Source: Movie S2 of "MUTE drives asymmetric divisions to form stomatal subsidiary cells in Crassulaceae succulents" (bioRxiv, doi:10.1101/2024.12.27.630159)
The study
The authors ask how stomatal complexes form in Kalanchoë laxiflora (OBG accession) and which genes control this. A mature complex has two guard cells (GCs) surrounded by three unequally sized subsidiary cells (SCs).

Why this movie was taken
It is part of the basic description of cell divisions in the developing leaf epidermis, without mutation of the genes studied. Plants express a plasma membrane marker (35Sp:mCherry-AtPIP1;4), shown in grey as cell outlines. One young attached leaf (ideally 0.5-1 cm at the start) was re-imaged by confocal microscopy; Z-stacks were turned into 3D views and oriented flat. Single panel, 10 frames, with printed clock from 0d to 9d. False colours, following the paper's related figure: lilac, stomatal lineage ground cells (SLGCs); purple, meristemoid1; orange, meristemoid2; yellow, SCs; green, guard mother cells and GCs. The numbers on cells are not explained in the available text. Scale bar length is not stated for this movie.

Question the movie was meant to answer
What happens to the cell coloured at 0d, and to any descendants, over the following days?

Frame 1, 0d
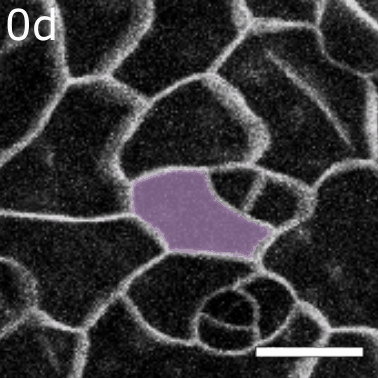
The young leaf epidermis is still dividing and building stomata, each of which will mature as two guard cells enclosed by three unequal subsidiary cells that probably support the guard cells mechanically and by exchanging ions and water. In other leaves, such as those of Arabidopsis, a meristemoid divides asymmetrically, leaving a larger sister (an SLGC) and renewing a smaller meristemoid. The meristemoid finally becomes a guard mother cell, which divides symmetrically into paired guard cells. Because mCherry-AtPIP1;4 marks plasma membranes, each new division appears as a new boundary, so daily imaging can show whether this Kalanchoë cell divides, how unequally, and which daughters become guard or subsidiary cells.

At 0d the tracked cell is a single, undivided, irregular cell that the authors class as an SLGC, the larger product of an earlier asymmetric division; shape alone cannot prove that identity. It has no internal wall, but its surroundings are active. Two small cells beside it share a straight wall, so they are probably recent sisters. The cell group just below has nested curved walls enclosing a small rounded pair, as expected from successive inward-directed unequal divisions, and a very faint arc inside one of that pair may be another division just finishing. A straight line inside a larger neighbour ends short of the cell border, so it is not secure evidence of a division and may be a membrane lying deeper. Neighbouring lineages are thus at different stages, and nothing yet reveals whether this SLGC will become a pavement cell or divide again.

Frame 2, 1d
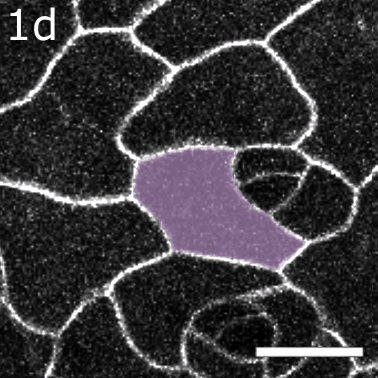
The tracked SLGC is growing without dividing. Its outlined area is roughly 1.6 times that at 0d, with the scale bar unchanged, yet no mCherry-AtPIP1;4 membrane crosses it. Surrounding cells enlarge too, so this is probably general leaf expansion: turgor stretching loosened walls. The cell keeps its class tint, and a day without division does not yet show whether it has stopped for good or is preparing to divide.

The neighbouring lineage moved faster. Both presumed sisters border the tracked cell; one of them has split along a new curved wall that runs from that border to the partition already present at 0d, while the other stays undivided. Such turned, one-sided division is how a small inner precursor becomes surrounded by sisters.

In the group below, the very faint arc seen at 0d in one cell of the rounded pair is now a clear curved membrane enclosing an oval cell, possibly a guard mother cell or its precursor. That division was therefore probably already finishing at 0d. The rounded pair was not a guard cell pair, and its undivided partner is probably a future subsidiary cell.

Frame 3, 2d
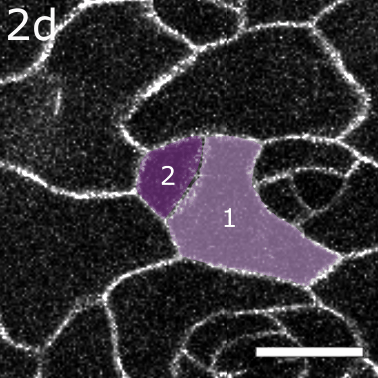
The tracked SLGC has divided unequally, making a small cell (2) that the authors class as meristemoid1 and a large SLGC (1) about three and a half times its area. An SLGC here can therefore resume asymmetric division and found a new stomatal precursor after at least a day of growth without division.

The new wall bows toward cell 1 and places cell 2 at the end farthest from the neighbouring complex. In Arabidopsis, such spacing divisions use secreted peptide signals and a cortical polarity patch to keep new precursors off existing ones. A similar mechanism is plausible here, though untested by this marker.

In that neighbouring complex, the inner cell has divided again behind another turned wall. A small triangular cell is now enclosed by three unequal sisters. These may be future SCs around a guard mother cell, but the triangular cell could equally be a precursor with further divisions to make.

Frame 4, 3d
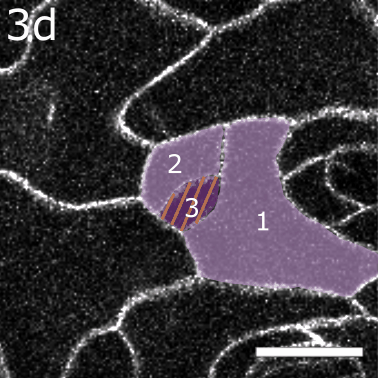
Cell 2 acted as a meristemoid and divided unequally within a day of its birth, leaving a larger sister (still 2, now classed as an SLGC) and a small inner cell (3), about half its area. The parent of cells 1 and 2 went at least a day undivided, and cell 1 shows no new wall here, so the small daughter is cycling faster, probably because it retained more of the stomatal-lineage programme.

The new curved membrane meets the day-old wall with cell 1, placing cell 3 against that wall. This inward turn is probably the start of the nested pattern seen next door. It also means that pointing away from the neighbouring complex cannot explain every division: cell 3 lies on the side facing it, though cell 1 still separates them. Cell 3's striped colouring combines meristemoid1 and meristemoid2, probably marking a transition or uncertain identity.

Cells 1 and 2 (with 3) keep expanding. In the neighbouring complex, the enclosed inner cell has enlarged, and a faint new membrane now curves into it from one corner. It is probably dividing again, though whether this cuts off another sister or begins a guard cell pair cannot be told at the edge of the view.

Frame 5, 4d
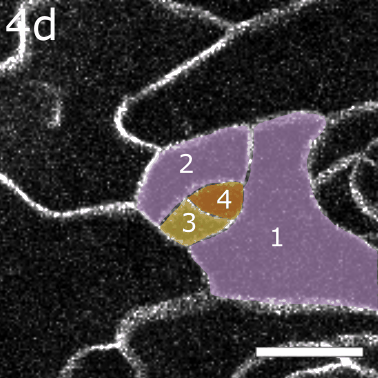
Cell 3 has divided, and its daughters have taken different fates: cell 4, classed as meristemoid2, stays a precursor, while its sister (still 3) becomes the lineage's first SC. Cell 3's striped label at 3d therefore probably marked a cell moving from meristemoid1 divisions, which leave SLGCs, to meristemoid2 divisions, which build the complex.

The two daughters have similar areas, so their fates probably depend more on inherited or positional factors than on size. The new membrane runs from the wall with cell 2 to the wall with cell 1, so the division plane has turned again. Cell 4 now lies inside, bordered only by cells 1, 2 and 3, while SC 3 reaches the outer neighbour. In grasses, SCs are recruited from neighbouring cell files; this SC instead comes from the stomatal precursor's own lineage.

Cells 1 and 2 enlarge without dividing, so division is again confined to the innermost cell, at about one round a day.

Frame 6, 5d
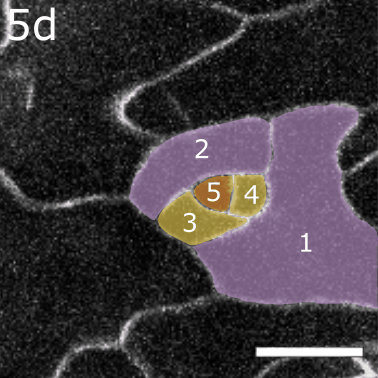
Cell 4 has divided in turn, producing a second SC (still 4) and a new inner precursor, cell 5, still classed as meristemoid2. This supports the one-round-a-day rhythm and the reading that meristemoid2 divisions build the complex. Cell 5 is only slightly smaller than its sister, so size again is a weak guide to fate, but it is smaller than cell 4 was a day earlier: the precursor shrinks because it divides faster than it regrows.

The new membrane links the wall with cell 2 to the wall with SC 3, a sharp turn from the previous division. SC 4 now separates the precursor from cell 1, leaving cell 5 enclosed by 2, 3 and 4. With two SCs made, a third facing cell 2 would complete the ring; such turning may reflect polarity reset by the newest wall, which this marker cannot test.

Cells 1 and 2 and SC 3 enlarge without dividing. A faint line inside the neighbour's lobe next to cell 2, traceable since 3d, does not clearly join the border at its far end. It may be a membrane lying deeper or a fold, so it is not good evidence of another division.

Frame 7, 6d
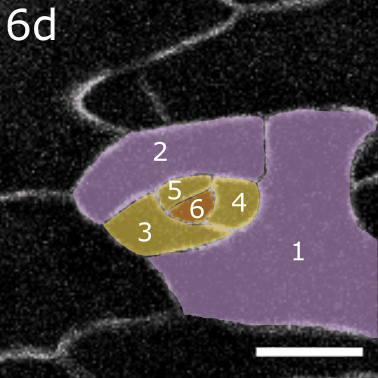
Cell 5 has divided and closed the ring. Its outer daughter (still 5) becomes the third SC, facing cell 2 as anticipated, while the inner daughter, cell 6, remains a meristemoid2. The new membrane spans from the wall with SC 3 to the wall with SC 4, another turn of the division plane, so cell 6 now touches only SCs and no longer borders cell 2. The neighbouring complex had a similarly enclosed inner cell at 2d and then probably divided again, so enclosure by three sisters need not by itself end division.

The SCs' unequal sizes follow their birth order: 3 is largest, then 4, then 5. Each round partitions a small inner cell, and older SCs have had longer to expand; SCs 3 and 4 both enlarged again today. Cell 6 is the smallest precursor so far. It is not yet classed as a guard mother cell, so ring completion and that fate change are separable here, or the switch is simply not yet recognisable.

Cells 1 and 2 grow without dividing. The line in the neighbour's lobe persists and is clearer, but its upper end still stops short of the border, so it remains a doubtful wall.

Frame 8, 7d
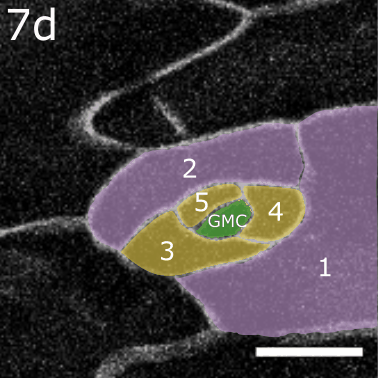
Cell 6 has stopped dividing unequally and become a guard mother cell (GMC), by the authors' class. It made this change without dividing: no new membrane crosses it, and it still touches only SCs 3, 4 and 5. After an unequal division in every interval from 1d to 6d, the innermost cell has broken its daily rhythm just as the ring of three is complete. The fate change therefore seems to follow the third SC division by up to a day, while the cell grows about 1.4-fold instead of being cut smaller.

In Arabidopsis, the transcription factor MUTE ends unequal divisions, commits the meristemoid to GMC fate and primes it for one symmetric division. There, repeated division shrinks meristemoids until a size threshold triggers commitment [PMC10881030]. The precursor here also shrank at each round from 3d to 6d, so size is a candidate trigger, as are division count and contact with SCs; a membrane marker cannot distinguish these.

All three SCs, and the visible parts of SLGCs 1 and 2, expand without dividing. The line in the neighbour's lobe is sharper, yet both ends stop short of the border, so it may still be a deeper membrane or fold rather than a division wall.

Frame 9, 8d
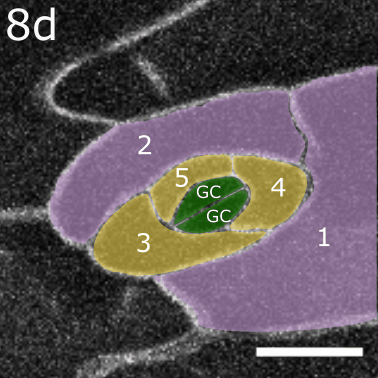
The guard mother cell has made its terminal division: a single straight membrane runs along its long axis, splitting it into two nearly equal cells that the authors class as GCs. The earlier lineage divisions placed curved walls to set unlike sisters apart. This one runs from near the corner between SCs 3 and 5 to SC 4, giving two matching cells. No pore can be recognised yet, so the GCs are young.

The inner cell took about two intervals to divide, against one in earlier rounds. In Arabidopsis, MUTE induces a cell-cycle inhibitor that slows the cycle before this division, and FAMA and FLP then prevent further ones; similar control is plausible here. The GC pair covers about twice the GMC's 7d area, so growth accompanied division.

SC 5 now curves around one GC as all three SCs expand. None of them divides, nor does SLGC 2 or the visible part of SLGC 1.

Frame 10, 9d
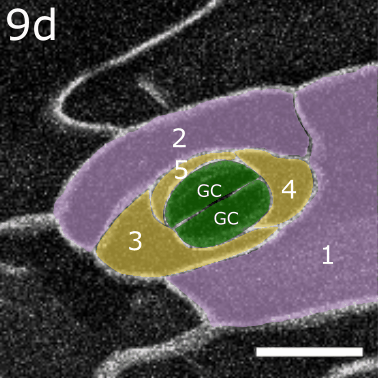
The young GCs are now expanding and shaping the complex. The pair covers roughly twice its 8d area and has rounded into a broad oval, while the complex's outer boundary has barely grown. The GCs therefore gain surface area mainly at the SCs' expense: SC 5 is squeezed to a thin crescent, and SC 4 and the arm of SC 3 have narrowed. Rising GC turgor and wall loosening probably drive this, either compressing the SCs or making the GCs bulge over them; a surface view cannot show whether SC volume fell.

The middle of the wall between the GCs looks darker and slightly wider, perhaps because their membranes are starting to part where the pore will form, but no open pore is clear.

No tracked cell divides. Over nine days, five unequal divisions and one symmetric division turned one SLGC into two SLGCs, three SCs and two GCs, so this entire complex is clonal.

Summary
In this leaf, one stomatal-lineage cell builds a whole stomatal complex through successive inward divisions, each leaving an outer sister behind. The tracked SLGC grew without dividing until 1d. By 2d it had cut off a meristemoid (cell 2), and by 3d that had left an SLGC and an inner cell (3). Three further divisions, seen at 4d, 5d and 6d, produced SCs 3, 4 and 5 in turn, closing a ring around the precursor, which was smaller after each round. The precursor became a GMC by 7d without dividing, then divided symmetrically by 8d. The young GCs expanded into a broad oval by 9d, but no open pore was clear.

Division stayed in the innermost cell, at about one round per day, while older sisters mainly expanded. The daily rhythm is not fixed: in the paper's companion lineage (Movie S1) two divisions fell in one interval and none in another. In Arabidopsis, polarity proteins orient such divisions, MUTE ends them, and falling meristemoid size triggers commitment [PMC10881030]; similar controls are plausible here, but mCherry-AtPIP1;4 shows only cell boundaries.

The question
The SLGC coloured at 0d gave rise to two SLGCs, three SCs and two GCs, through five fate-asymmetric divisions and one symmetric division. The movie answers this clearly for one lineage. The 2d to 6d frames show the successive sisters, 7d shows the GMC and 8d the GC pair, while 9d shows the assembled complex.

Some limits remain. Fate names are the authors' classes, since no fate marker is present. Cell 1 extends beyond the field from 3d or 4d on, so a division there could be missed. Daily imaging leaves division times uncertain by up to a day, and the GCs are not followed to a working pore.

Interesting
1. Cells 2, 3, 4 and 5 were laid down in one rotational direction, an inward spiral. The SCs of the companion lineage also follow one direction, but the opposite one if both views face the same way. Each newest wall might reset polarity, with handedness set by the first turn. The order is fairly certain in these two lineages, its generality unknown. Score handedness in many complexes and image polarity reporters.

2. The GCs roughly doubled in area from 8d to 9d while SC 5 lost about 40% of its area and the complex's outline grew only about 5%. The SCs may yield mechanically, or the GCs may bulge over them. The area change is clear, the cause uncertain. Measure cell volumes in the original Z-stacks and ablate single SCs.

3. A line in the neighbour's lobe beside cell 2, faint from 3d and clearer to 9d, does not clearly join the cell border at both ends. A similar line in the companion movie crosses a cell border and lies in a cell the authors count as undivided. A deeper membrane or surface fold is therefore likelier than a division wall, though an incomplete wall is not excluded. Confidence is moderate; check optical sections and stain walls.

